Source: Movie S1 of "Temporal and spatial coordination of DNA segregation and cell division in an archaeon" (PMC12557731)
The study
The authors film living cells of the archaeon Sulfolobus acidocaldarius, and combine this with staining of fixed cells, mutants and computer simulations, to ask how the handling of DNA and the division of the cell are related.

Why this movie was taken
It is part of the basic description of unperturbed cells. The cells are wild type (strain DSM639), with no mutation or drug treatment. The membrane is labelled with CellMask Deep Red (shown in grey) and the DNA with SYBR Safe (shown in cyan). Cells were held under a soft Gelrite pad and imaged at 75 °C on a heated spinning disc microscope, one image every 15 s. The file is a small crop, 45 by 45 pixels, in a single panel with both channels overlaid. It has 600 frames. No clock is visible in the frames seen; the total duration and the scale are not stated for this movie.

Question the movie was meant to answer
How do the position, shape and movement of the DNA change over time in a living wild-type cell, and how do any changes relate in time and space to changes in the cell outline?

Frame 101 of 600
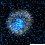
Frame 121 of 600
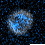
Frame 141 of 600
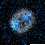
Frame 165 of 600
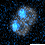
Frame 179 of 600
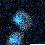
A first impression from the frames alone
Chromosome separation and compaction are two distinct steps: the DNA parts while still loose, then each mass condenses as the membrane starts to fold in. Seen: two masses with a DNA-poor gap persist in a nearly round cell (137, 141) and are no brighter than the earlier spread DNA. By 154-165 they are small and bright, while CellMask builds up in the gap and the outline then indents. Known: Sulfolobus has no known mitotic spindle, and CdvB removal by the proteasome triggers constriction. Inference: separation does not need visible constriction or prior compaction. The near coincidence of compaction with ingression suggests that one cell-cycle switch, perhaps the proteasome step, triggers both. Only one cell and one optical section are shown, and an early unlabelled ring could already be present.

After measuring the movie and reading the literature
Archaeal DNA parts before the cell visibly furrows
In both filmed normal Sulfolobus divisions the DNA split into two masses before the outline pinched in, an order already published, but only one of the two showed a clear later brightening step and it did not start exactly with the membrane change.

Two things count against the finding and come first. The tests it needs for cause (a 3D record, labelled ring proteins, proteasome inhibition) do not exist in these movies. And when I repeated my timing fits with free windows and bootstrap, the tidy coincidence of brightening with ingression fell apart. In Movie S1 membrane signal in the gap begins to rise at frames 128-134 and DNA brightens from 140-141. In S2 the start of brightening cannot be fixed at all.

What survives is simpler. In both wild-type divisions (2 of 2) the DNA parts before the outline indents. In S1 a lasting gap forms at frames 128-132 and the waist narrows after about 158. In S2 the gap is there by 62 and notches appear near 91-96. In neither are the masses brighter when they first part. In three division-blocked mutant cells (0 of 3) no such gap forms in 600 frames, with a measure that detects it in both wild-type cells. Against the membrane signal rather than the outline, separation is clearly first in one of two.

The second half, loose then condensed, holds for one of two by brightness: S1 rises from about 90 to 137, but S2 dips and only returns to its pre-split level. By area the two cells disagree the other way: S1 masses shrink while separating as well as later, S2 masses shrink only later and then relax. In S1 more than half of the brightening is extra signal reaching the optical slice, since total DNA signal rises by 58%. Neighbours in S2 stay level, which argues against a field-wide focus change there; S1 has no such control. Condensation in depth, movement into focus and dye binding remain open.

The order is already printed. PMC7372223 describes separation followed by relatively sudden compaction at furrow onset, in 50 immobilized and 20 free cells. The source paper gives 5.5 min from segregation to constriction, treats compaction as part of segregation, and shows dim-then-bright masses in Fig. 2G without comment; its Fig. S2D does not show brightening before constriction.

The proteasome idea is untested here, and the source model places the inhibitor arrest after compaction. Verdict: the order is real and known; 'two distinct steps' is weakly supported; the shared switch is not supported.

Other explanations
1. Optical-plane or geometry effect adds to the brightening. For: total in-plane signal rises 58% in S1; S1 membrane mean and rim also dip and recover, earlier; S1 has no neighbour control. Against: in S2 three neighbours change x0.95-0.99 while the dividing cell rises x1.23, though the right neighbour also has a small dip at frame 90 and frame-level correlations of 0.4 hint at some shared fluctuation. Substantial contributor 55%; whole cause 15%.
2. One graded separation-plus-compaction process: fits S1 area, not S2 area. 45%.
3. Separate later condensation step: fits S1 amplitude and S2 area; weakened by S2 amplitude. 35%.
4. Bleaching followed by greater dye binding: untested. 15% as contributor.
5. Display clipping: blue clips, but G-R shows the same S1 rise. 2%.
6. Upstream ring-completion decision point feeding DNA segregation and division: the authors' model; agrees with no separation in 3 of 3 mutant cells. 60%; these movies do not show the ring.
7. Proteasome switch triggers compaction: the source model puts the inhibitor arrest after two compact foci. 8%.

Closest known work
Nearest, passages opened: PMC7372223 (2020). Same strain (DSM 639) and DNA dye. It states that chromosomes lose their diffuse organization as they separate, followed by a relatively sudden compaction that coincides with the onset of furrowing; scored with and without a Gelrite pad. Same: the entire claimed order. Differs: here two cells are measured frame by frame, compaction is smooth in S1 area, net brightening is 1 of 2, and the exact coincidence is not reproduced. New residue: only that in-plane DNA signal is not conserved (a measurement caution).
PMC12557731 (source, opened): separation before constriction, one rapid event.
PMC12909875 (passages opened): ring needed before segregation; CdvB disassembly and degradation a few minutes later for constriction; no compaction trigger in those passages.
PMC10017037 (passages opened): separated nucleoids in dominant-negative Vps4 cells; no compaction timing in those passages.
PMC12284271 (listing only, not opened).

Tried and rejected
Withdrawn: the 2-frame coincidence from a check (window-edge hinge in S2; moving-line membrane measure in S1), overturned by a check. Rejected: 2-means on S2, whose mask merged neighbours. Unusable: fixed-patch DNA valley in S1, which gave sustained separation only from 141, against the images and the moving dip, probably because the patches miss the masses; fixed-patch S2 brightness, negative slope; S1 two-Gaussian fit at frame 113. Not run because no data exist: 3D, labelled Cdv proteins, proteasome inhibition, Vps4 mutant, mutant with constriction but no furrow. Mutant movies are dimmer and scaled differently from S1/S2.

